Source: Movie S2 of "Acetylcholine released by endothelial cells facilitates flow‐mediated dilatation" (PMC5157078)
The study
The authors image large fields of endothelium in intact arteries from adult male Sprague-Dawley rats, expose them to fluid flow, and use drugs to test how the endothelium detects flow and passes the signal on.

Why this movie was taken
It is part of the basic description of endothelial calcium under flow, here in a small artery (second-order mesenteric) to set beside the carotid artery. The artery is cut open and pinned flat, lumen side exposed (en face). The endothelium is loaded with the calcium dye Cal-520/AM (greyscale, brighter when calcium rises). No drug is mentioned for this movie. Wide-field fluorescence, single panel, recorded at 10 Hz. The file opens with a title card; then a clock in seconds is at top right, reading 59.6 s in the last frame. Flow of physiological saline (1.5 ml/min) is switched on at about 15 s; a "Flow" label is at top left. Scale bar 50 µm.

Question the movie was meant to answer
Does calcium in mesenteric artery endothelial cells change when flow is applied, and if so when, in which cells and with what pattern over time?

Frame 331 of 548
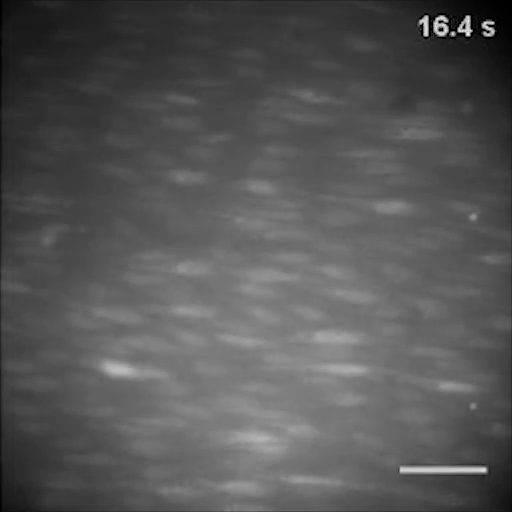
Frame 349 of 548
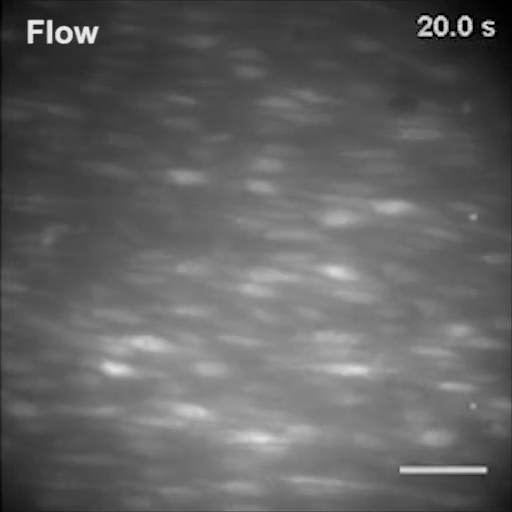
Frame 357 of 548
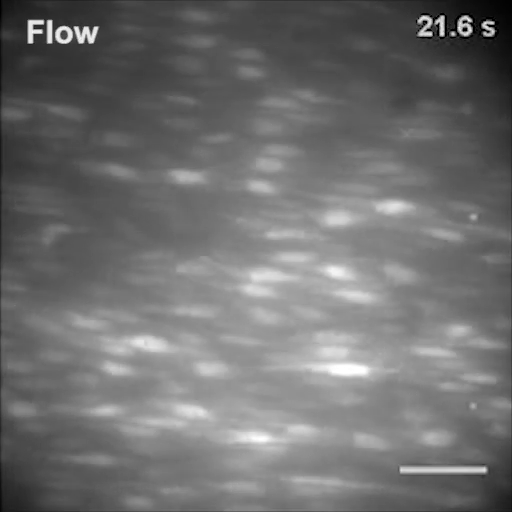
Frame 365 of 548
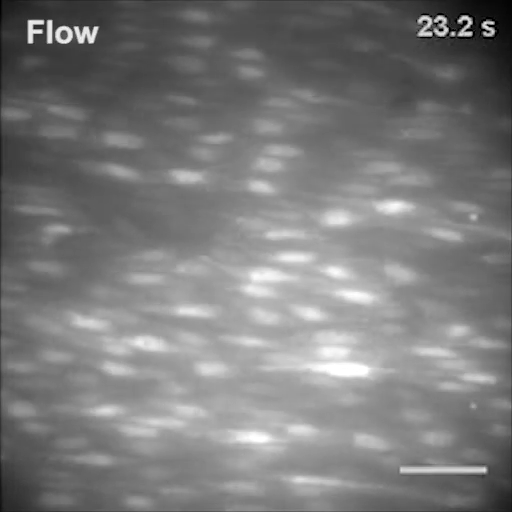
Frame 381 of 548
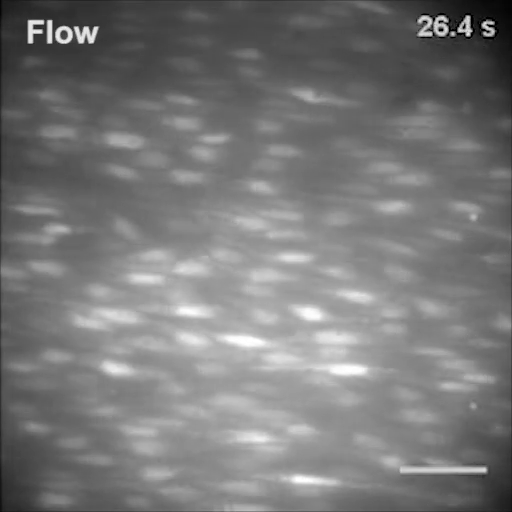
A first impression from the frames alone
How early a cell responds to flow predicts whether it keeps firing. Earlier tracking in the notes found that all 18 strong responders starting before 19.5 s fired again, about every 11 s, but only about a third of 27 starting after 24 s did. The sheets agree: cells lit by 20 s (lower left, right of centre, small lower-right cell) return several times, while several cells first bright near 25 s stay near rest. One property, such as receptor number, IP3 production or store content, may set both latency and rhythm. Late starters have about 5 s less recording, which seems too little to explain the difference but must be corrected for.

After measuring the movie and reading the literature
Artery cells that answer flow first pulse fastest
In five movies of rat artery lining, the cells whose calcium rises first when flow starts tend to go on pulsing more often than cells that rise a few seconds later; in the one artery with two flow steps, cells largely kept their rank.

The cause of this pattern is untested, and the one partial test of it, in S3, came out weak: flow latency barely predicted pulsing under added acetylcholine (-0.34 local; -0.06 in raw signal). What is seen is the pattern itself.

Endothelial cells that raise calcium first when flow starts go on to pulse more often. The first reader saw this in Movie S2 and worried that late cells had less recording left. I segmented the field and counted events in the same 30 s after every cell's own first peak. Latency and count were inversely related (rho -0.75, N=119), and intervals lengthened from about 10 s to about 19 s. A common late window agreed (-0.69). All 18 cells starting before 19.5 s fired again, as reported, but 18 of 29 starting after 24 s did too, so 'a third' depends on threshold. It is a gradient, not two kinds of cell.

Artefacts do not account for it. The sign held in 18 of 18 analysis settings, in bright and isolated cells, and vanished when onsets were randomly re-assigned. Four cells active before the flow label were excluded. Out-of-focus light does matter: raw fluorescence gives a weaker relation.

It repeats in four of four other movies, 20 of 20 tests. Carotid movies S1, S3 and S8 gave -0.65 to -0.71; mesenteric S9 was weaker (-0.38), and one of its interval tests was null. Within the faster half of S1 cells it was not significant. In the main movie timing was unrelated to response size, but in S1 and S8 earlier cells were also larger.

S8 supplies the repeat-flow test: in 90 matched cells latency ranks persisted (0.81), and latency in one run predicted count in the other (-0.74, -0.73). That is one artery. After atropine almost no S8 events remained.

A stable cell property setting both delay and rhythm fits best. The paper reports that flow acts through released acetylcholine and IP3, and the same group linked acetylcholine sensitivity to receptor density; choosing among these is inference. Late cells as followers of neighbours remains open: onset clusters in four of five movies, although removing neighbourhood trends leaves most of the relation.

The paper measures latency and frequency and shows amplitude reproducibility. In Figures 1-3 and the passages read, nothing joins latency to frequency; Figures 4-23 were not opened. Reproducible latency and frequency 'fingerprints' are already described in HeLa cells, so this is a new case of a known kind. Deciding tests are repeated graded flow and low acetylcholine steps in the same cells, M3 staining, and gap-junction block.

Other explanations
1. Shorter recording for late cells. Rejected: equal post-onset windows.
2. Detection or amplitude bias. Unlikely (<5%): 18 of 18 settings, amplitude control, re-assigned-onset control.
3. Out-of-focus light or background subtraction. Inflates some of the effect (raw is weaker in most comparisons) but is not the cause (<10%): it holds in raw F in every movie, and in top-amplitude and isolated cells.
4. Spontaneously active cells posing as early responders. Four ROIs start at 14.9-15.9 s, before the label; rho is -0.75 without them.
5. Late cells are followers recruited once through gap junctions, early cells pacemakers. About 25%, not excluded; the decisive test (gap-junction block) is not in the movies. For: onset is spatially clustered in 4 of 5 movies (S1, S3, S8, S9: 0.37-0.48). Against: not in the main movie (0.10, p 0.30); after removing neighbourhood trends the relation stays at -0.73 (main), -0.72 (S1), -0.58 (S3), -0.56 (S8), -0.30 (S9). Stable ranks fit this rival as well.
6. Uneven flow arrival or local shear. About 5-10%: x and y explain little in the main movie (-0.17, -0.13), partial rho unchanged; stable ranks would fit it too.

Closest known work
Nearest opened in kind: PMC3903530 (passages; HeLa, histamine). States, citing earlier work, that individual cells have reproducible responses in amplitude, frequency, shape and latency ('fingerprints') and that frequency follows stimulus intensity; links PLC-beta isoforms to variability. Left as new: a direct latency-frequency relation, in intact arterial endothelium, under flow.
PMC4836367 (opened, passages; intact rat carotid, exogenous ACh): cells differ in ACh sensitivity, sensitive cells cluster, sensitive regions have more M3 receptor, and higher ACh shortens the spread of activation. Nearest in tissue. Differs: agonist not flow; no relation of a cell's latency to its later rate in passages read.
PMC5157078 (source, opened in part): latency and frequency measured, not related in what I read; repeatability shown for amplitude.
PMC12373179 (opened, passages; HEK293): cell-specific mean intervals; no latency-interval result in passages read.
PMC9170162 (opened, passages): networks of the first 25% of responders to ACh or histamine; does not compare their later rate in passages read.
PMC12354650, PMC13124488: search results only, not opened. Older hepatocyte work was searched for but not found in this library, so a non-open precedent is possible.

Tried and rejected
Rejected: two classes of cell (data graded); 'a third of late cells refire' (18/29 at my threshold); first-event width (0.14), first-peak size (-0.05) and resting brightness (0.03) as drivers; sparse decoding hiding the effect (main thinned to 0.8 and 1.2 s: -0.72, -0.71).
Went against the reading: S9 weak throughout (-0.26 to -0.38) and its raw interval test at 0.25 null (p 0.37). S1 faster half not significant (-0.23, p 0.07). S3 flow latency v ACh rate -0.34 local, null in raw. Amplitude linked to latency in S1 (-0.32 to -0.50) and S8 local (-0.29 to -0.39), and S8 run-1 amplitude predicts run-2 count (0.25 local, 0.56 raw); the S8 latency effect survives amplitude control (-0.73 local, -0.51 raw). S8 run-1 latency adds to run-1 count for run-2 count locally (-0.42) but not in raw (-0.02), so no extra predictive power is claimed. First/max peak ratio has a small link to latency in the main movie (0.21, p 0.02).
Not run: S9 atropine half; movies S4, S6, S7 not opened; S5 (spontaneous activity) not opened by me.

